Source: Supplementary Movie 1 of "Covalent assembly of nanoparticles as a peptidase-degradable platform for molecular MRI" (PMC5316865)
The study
The authors build micron-sized iron oxide particles (mMPIO), intended as targeted MRI contrast agents, by covalently joining many dextran-coated iron oxide nanoparticles through peptide linkers. They test the particles in solution, in cultured cells and in mice.

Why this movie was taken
It follows the particles with live cells of the mouse macrophage line RAW264.7. The mMPIO carry the dye AlexaFluor 488 (green); whether this batch is the amine- or carboxylic acid-terminated type is not stated. Cells were incubated with particles for 30 min at 37 °C, then given fresh medium and imaged live at 37 °C on a laser scanning confocal (63x, 1.4 NA objective). Single panel: green fluorescence over a grey transmitted-light image, in which the cells themselves are unlabelled. One image every 2 min for about 12 h (365 frames). No clock or scale bar is visible in the first and last frames; the green line along the right edge is present in both.

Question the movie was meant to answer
What happens to the fluorescent particles over hours with macrophages, in number, brightness and position?

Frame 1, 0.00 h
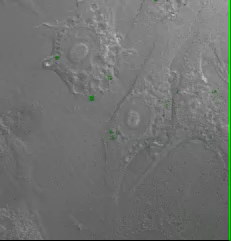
These macrophages are professional phagocytes that normally recognise a particle through surface receptors, wrap it in actin-driven membrane and seal it in a phagosome. From other work, the phagosome then fuses with lysosomes, acidifies and acquires proteases such as cathepsins. The mMPIO suit that pathway: they are micron-sized, their dextran coat is a plausible ligand for scavenger or lectin receptors, and their peptide linkers could be cut by lysosomal proteases. The movie asks whether cells carry, cluster, retain or dismantle them. AlexaFluor 488 is fairly insensitive to pH, so later dimming would not simply report acidification, though bleaching or leaving the focal plane could mimic breakdown.

At the start, after the 30-min pulse, the cells are adherent and widely spread, with nucleoli clear inside smooth nuclei, and granular, vesicle-rich cytoplasm alongside. Few mMPIO are present, as discrete spots nearly all on or beside cells. The brightest sits at the lower margin of the upper-left cell, perhaps still outside or just bound; others overlie granular cytoplasm, and a small cluster lies near the neighbouring cell's nucleus. Fainter spots in the cells further right may be smaller or out of focus. Uptake has probably begun, but one optical plane without a membrane marker cannot separate engulfed particles from surface-bound ones.

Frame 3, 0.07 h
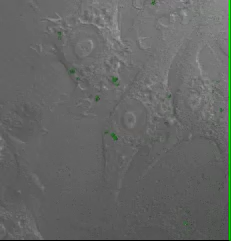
The upper-left macrophage is actively remodelling its edge, and its membrane now reaches past the brightest particle. That particle sat at the lower margin at the start; four minutes later curved ridges, probably actin-driven ruffles, lie around and beyond it. Similar folds have appeared along the cell's upper-left edge. In macrophages such ruffles can draw in fluid and fold over bound particles, so this one may be in the process of being engulfed, although the ruffle could equally be passing above or below it.

Other mMPIO remain associated with this cell, along its left flank and in the granular cytoplasm at its right, but they shift too far between two-minute images to match each one confidently. Their number and brightness are not yet informative: the cluster beside the neighbour's nucleus nearly vanished at the midpoint and then returned as a compact group, so movement through the focal plane is the likelier explanation than loss or breakdown.

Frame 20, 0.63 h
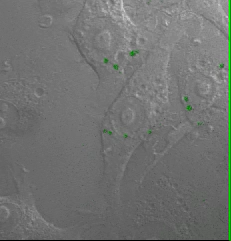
The upper-left macrophage has pulled in its ruffled margins, and its body has moved toward its neighbours, bringing its mMPIO with it. Its nucleus shifts up and to the right while the neighbour's nucleus hardly moves, so this is real cell movement. The left edge is now smooth, suggesting retraction there.

Two or three bright mMPIO gather near the cell's lower tip, then lie closer to the nucleus among clear, round vacuoles. Being carried along and moving inward favours engulfment over loose contact, although firmly surface-bound particles could also travel this way. The vacuoles may be macropinosomes formed by the earlier ruffling. In other macrophages, dynein draws maturing phagosomes inward along microtubules, which probably happens here too.

The neighbour keeps smaller spots beside and below its nucleus, and two bright ones now flank the right-hand cell's nucleus. Spots still come and go between images, so neither new uptake nor breakdown is established.

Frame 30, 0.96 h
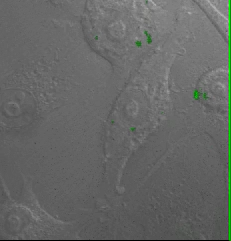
The right-hand macrophage has let go of much of its spread area and contracted into a rounded body, opening a bare gap beside its neighbour. Most of this happens within about ten minutes, after which the cell shifts outward past the edge of the field. Its nucleus and nucleolus stay distinct, so actomyosin-driven retraction after loss of adhesions is likelier than mitotic rounding. Its two mMPIO draw together early and remain as a cluster at the retracting rim. By the end the brighter one sits on or just beyond the cell outline, so surface attachment at the trailing side is as plausible as a peripheral phagosome. The stronger signal could come from crowding or a better focal position.

The upper-left macrophage keeps its bright mMPIO, which stay together as they move around its nucleus into granular cytoplasm, further favouring internalisation there. The cell between them retracts its lower process to a thin, bulb-tipped tail. Its few small spots flicker, so their loss is not established.

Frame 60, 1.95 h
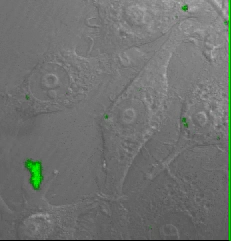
The right-hand macrophage has re-spread, so its earlier rounding was a reversible contraction rather than detachment or division. It is flattening again within about ten minutes and later sends out a long lower process, probably by renewed actin protrusion and adhesion. Its mMPIO stay with it and now lie beside the nucleus, which makes internalisation likelier than my earlier trailing-surface alternative, without proving it. The far-left macrophage migrates inward, granular cytoplasm leading, with a small spot behind its nucleus; the upper cell still carries its bright mMPIO.

A very bright mass, roughly twenty times the area of a usual spot, is absent at 1.81 h and present at 1.85 h beside the middle cell's lower process. By 1.91 h it has crossed the bare gap to the lower-left cell's process, changing shape as it goes. No cell showed a comparable store of mMPIO and no cell moves that fast, so intracellular clustering is unlikely; a loose aggregate of mMPIO drifting through the medium fits better. It passes two cells within minutes, so contact may be chance, and engulfment is not shown.

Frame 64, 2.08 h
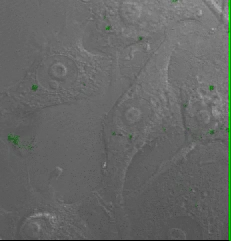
The very bright mMPIO mass was probably never engulfed by the lower-left macrophage. Over eight minutes it changes shape and orientation from image to image, as a loose extracellular aggregate tumbling in the medium might, and shifts away from that cell's process into the bare gap. Within the last two minutes it becomes a dim, scattered patch further left. Lysosomal cleavage of the peptide linkers is an unlikely cause, since no cell visibly encloses the mass; drifting out of focus, perhaps with some break-up, fits better.

The far-left macrophage keeps migrating toward the upper cell, and its mMPIO spot moves almost in step with its nucleus, favouring firm attachment or a phagosome carried within the cell. The right-hand macrophage simplifies its branched lower process, probably through partial retraction. Its mMPIO pair beside the nucleus gives way to a faint spot there and brighter ones above and below, so these particles may be moving between planes or along microtubules; fresh uptake is not established.

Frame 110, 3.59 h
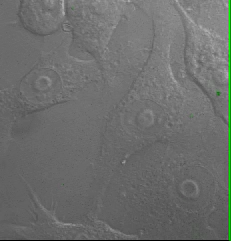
The upper macrophage divides. It draws in and thickens into a smooth, rounded body from about 2.5 h, a furrow pinches it by 2.87 h, and two bodies soon lie apart; the nearer daughter is briefly rough-surfaced, hangs from a thin tether and then broadens. Actomyosin rounding and a contractile ring would explain this. The mother's mMPIO are not seen from 2.54 to 2.93 h, yet two spots appear in that daughter at 2.97 h and flicker there until 3.59 h. Particles were therefore probably inherited, having been out of focus in the thick rounded cell rather than dismantled. In other macrophage-like cells, ingested beads are shared between daughters by chance (PMC2535564).

The right-hand macrophage leaves its place as a granular, mMPIO-bearing cell moves down from above, with a bright mass on its upper part at 2.84–3.07 h, so the bright particle at the right need not be the original one. The middle macrophage loses its lower process and spreads broadly, while its spots shift from below the nucleus to its right side, ending faint; vesicle transport or cytoplasm redistributing during spreading could do this. The far-left cell backs away, and its spot blinks on and off until 3.56 h, which fits focal movement better than proteolysis. The lower-right macrophage moves in, then settles after about 3.1 h.

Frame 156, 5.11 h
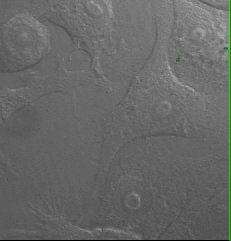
The middle macrophage still holds mMPIO, so its faint signal at 3.59 h was not breakdown. Several bright spots appear beside its nucleus by 4.09 h, fall to one by 4.35 h, return as two or three weak spots at 4.78 h and are essentially gone by 5.11 h. The right-hand macrophage's signal also peaks at 4.09 h, so movement of particles or cells through the focal plane is likelier than a burst of uptake followed by proteolysis; fresh uptake is not excluded.

The right-hand macrophage spreads against the middle cell and flattens enough to reveal its nucleus, probably by actin-driven protrusion. A bright spot repeatedly appears between its nucleus and that margin, though missing at 4.62 h, which suggests a phagosome or firmly bound particle.

The lower-right macrophage had only paused: it now migrates toward the bare gap with almost no visible mMPIO. The middle cell's lower margin becomes a smooth inward arc, as actomyosin tension between adhesions can produce. The far-left cell's nucleus leaves view, while the rounded cell above moves down and broadens, taking over the far-left position.

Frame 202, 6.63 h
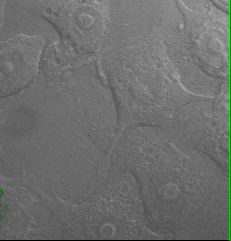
The middle macrophage has kept mMPIO throughout: after looking empty at 5.11 h, it shows several spots beside and below its nucleus by 5.87 h, then only a dim one, then none. Such reversals argue for movement through the focal plane rather than proteolysis, though fresh uptake could contribute.

The right-hand macrophage withdraws from this neighbour and becomes more compact. Its mMPIO, one spot and then a close pair, stay beside the nucleus as the cell shifts, supporting a carried phagosome, before fading by 6.63 h. A further macrophage spreads in beneath it from about 6.2 h, bringing a few small spots. A bright mass over the bare gap at 5.34–5.37 h shifts between images and becomes a dim, scattered patch by 5.41 h, and another appears further left at 5.51 h; both fit drifting extracellular aggregates.

The upper cell's process touches the middle cell and stays in contact. The lower-right macrophage reverses away from the bare gap after about 6 h, while a granular cell advances from below behind it, probably by actin-driven protrusion. A lower-left cell brings in scattered mMPIO at the field edge, so local counts depend partly on cell traffic.

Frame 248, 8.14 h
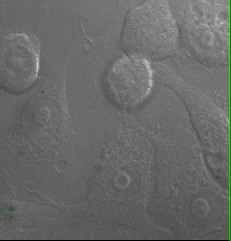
The middle macrophage divides. It is still spread, with a faint nucleus, at 7.65 h; by 7.88 h it is a smooth oval with no distinct nucleus. A waist forms at 7.95 h and deepens within two minutes, both halves turn rough-surfaced, and two rounded bodies are separated by a narrow neck by 8.08 h. Mitotic rounding and an actomyosin contractile ring would explain this, although no chromosome marker is present. Its mMPIO spot at 6.89 h is faint or absent afterwards, so partitioning cannot be followed.

The macrophage now at the far left, which came down from above, also rounds, but gradually and with its nucleus still visible at 8.14 h, so reduced adhesion is enough to explain its shape so far. The upper cell releases the middle cell and migrates down into the bare gap, trailing a thin tail and carrying one or two faint mMPIO, while the granular cell below advances.

The lower-left cell keeps scattered mMPIO. A bright mass stays at its margin from 6.69 to 7.58 h, weakening briefly midway. Its slow movement, unlike the tumbling aggregates, favours attachment or a large phagosome. It then leaves view, so breakdown is unproven.

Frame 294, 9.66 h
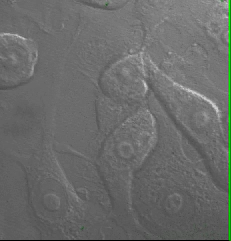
The middle macrophage's two daughters move apart, and the lower one readheres: it broadens from about 8.6 h into a vacuolated teardrop with two prominent nucleoli, while the upper withdraws to a thin strand by 9.16 h. That strand could be an intercellular bridge, but an elongated macrophage that had spread in at the right ends at the same junction, so a retraction tether is equally possible. This elongated cell becomes taut and its nucleus moves toward the junction, suggesting actomyosin tension across the contact. The far-left cell stays rounded with its nucleus intact, so it has not visibly entered mitosis.

The granular cell below draws in its broad sides and advances against the teardrop-shaped daughter, trailing a tail. The left macrophage migrates steadily downward, also trailing a long process, and a spot recurs in its cytoplasm at 8.44–8.84 and 9.13–9.43 h, which suggests a retained particle. The lower-left cell's scattered mMPIO are still visible at 8.84 h, before that cell is lost from view, so traffic explains their loss better than proteolysis. Bright masses beside the lower daughter at 8.24–8.27 h, near the junction at 9.10–9.16 h and beside the elongated cell at 9.56–9.63 h each go within minutes, so loose aggregates probably persist in the medium.

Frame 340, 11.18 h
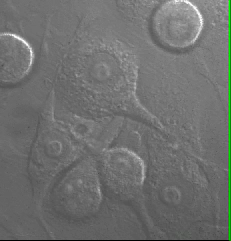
The elongated right-hand macrophage has broken its taut posture by migrating: granular cytoplasm spreads past the old junction, the nucleus follows by 10.42 h, and the rear narrows to a shortening tail. Frontal actin protrusion with actomyosin retraction behind would explain this. An mMPIO spot is seen in most images from 10.48 to 11.08 h and keeps almost the same offset from its nucleus at 10.68 and 10.91 h, favouring a carried phagosome or firm attachment. Its brightness swings up and down between images without a trend, so its absence at 11.18 h is too brief to show proteolysis.

The teardrop-shaped daughter apparently squeezes between the left and granular macrophages: a similar body, also with two prominent nucleoli, emerges below by 10.91 h and compacts. The left macrophage, no longer migrating downward, reverses toward its former trailing process.

The upper cell descends and becomes spherical, its nucleus distinct at 10.91 h but blurred by 11.18 h. The far-left cell likewise becomes a smooth sphere with no clear nucleus, so mitotic entry is plausible for both, though no chromosomes are seen. Bright masses at 9.79–9.86, 10.22, 10.29 and 10.91 h come and go within minutes, as drifting aggregates would.

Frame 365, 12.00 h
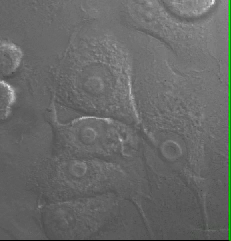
The far-left macrophage has probably divided. It is still a smooth sphere at 11.31 h; by 11.38–11.44 h it blebs vigorously, an indentation separates lobes of its surface around 11.60 h, and from 11.87 h a second rounded body emerges beside the first. The cortex also roughened as the middle macrophage divided, though less strongly. Apoptotic blebbing could look similar and part of the cell is out of view, but the first body becomes smooth again with a thin skirt of cytoplasm, which fits a readhering daughter better than a dying cell. The upper rounded cell stays spherical and drifts partly out of view, with no division seen.

The left, granular and two-nucleoli macrophages flatten and stack against one another, probably by renewed adhesion and spreading. The lower-right macrophage migrates up alongside them, nucleus included, trailing a tail.

The right-hand macrophage shows mMPIO above its nucleus, on and off, through 11.80 h, then only a faint spot below it, and the lowest cell shows a faint one until 11.87 h. None is clear from 11.90 h, but earlier blanks reversed. Some cells therefore still carry particles near 12 h; lysosomal breakdown remains unproven.

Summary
RAW264.7 macrophages bind particles, wrap them in actin-driven membrane and, as known from other work, deliver them to protease-rich lysosomes. Here, uptake had probably begun before imaging, since mMPIO already lay on or beside cells at 0.00 h. By 0.63–0.96 h the upper-left macrophage carried bright mMPIO near its nucleus as it moved, which favours phagosomes, although firm surface binding remains possible. The right-hand macrophage rounded by 0.96 h and re-spread by 1.95 h without losing its particles. Cells then kept migrating, trading contacts and dividing: the upper macrophage at about 2.87 h, the middle one at about 7.95 h, and probably a far-left one between 11.4 and 11.9 h. The upper cell's mMPIO vanished while it was rounded and reappeared in a daughter at 2.97 h. Cell-associated mMPIO thinned progressively, with many brief disappearances and returns. Large bright masses that came and went within minutes, from 1.85 h to 10.91 h, were probably loose aggregates outside the cells, although one stayed at a lower-left cell's margin for about 50 minutes.

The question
The movie answers partly. In position, mMPIO are mostly cell-associated, move with their cells and often sit near nuclei (0.96 h; the elongated right-hand cell at 10.68–10.91 h). In number, the fall is clear: about seven spots per image in the first two hours, three at 4–5 h and one after 9 h, with none clear from 11.90 h; their summed fluorescence drops about twentyfold, although the field stays full of cells. In brightness, the remaining spots are on average about a quarter lower in peak and roughly 40% smaller in area by 4–5 h, with little further trend, while individual particles swing up and down between images. Cells stay about as sharp late as early, and drifting aggregates are still as bright at 9.86 h as at 1.85 h, so a general loss of focus or detection does not explain the fall. Lysosomal breakdown is therefore a good candidate, but departure of loaded cells, particle depth, bleaching and dilution by division could contribute. One plane and one field, without a protease-inhibited control, cannot separate these.

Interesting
First, the right-hand macrophage contracted, then re-spread within an hour, keeping its mMPIO. Cargo may be held securely while adhesion is remodelled. I am confident of the shape change, less so that the particles were inside. A membrane dye, an adhesion marker and z-stacks would test this.

Second, particle-exposed macrophages still divide, and a daughter of the upper cell shows mMPIO within minutes of cytokinesis. I am confident of two divisions, because furrows are visible, and fairly sure of the third, where apoptosis is not excluded. In other macrophage-like cells, ingested beads are shared between daughters by chance (PMC2535564), so division could dilute the load per cell without destroying any. Labelled histone, a death dye and lineage-resolved particle counts would measure its share.

Third, particle load seems uneven: at 7.1–8.8 h the lower-left cell holds scattered mMPIO, when in view, while several neighbours show almost none. This could reflect differences in receptors, cell state, particle exposure or degradation. I am moderately sure of the unevenness, since focus contributes, and unsure of its cause. Whole-cell volumes, flow cytometry, receptor blocking and protease inhibitors could separate these.

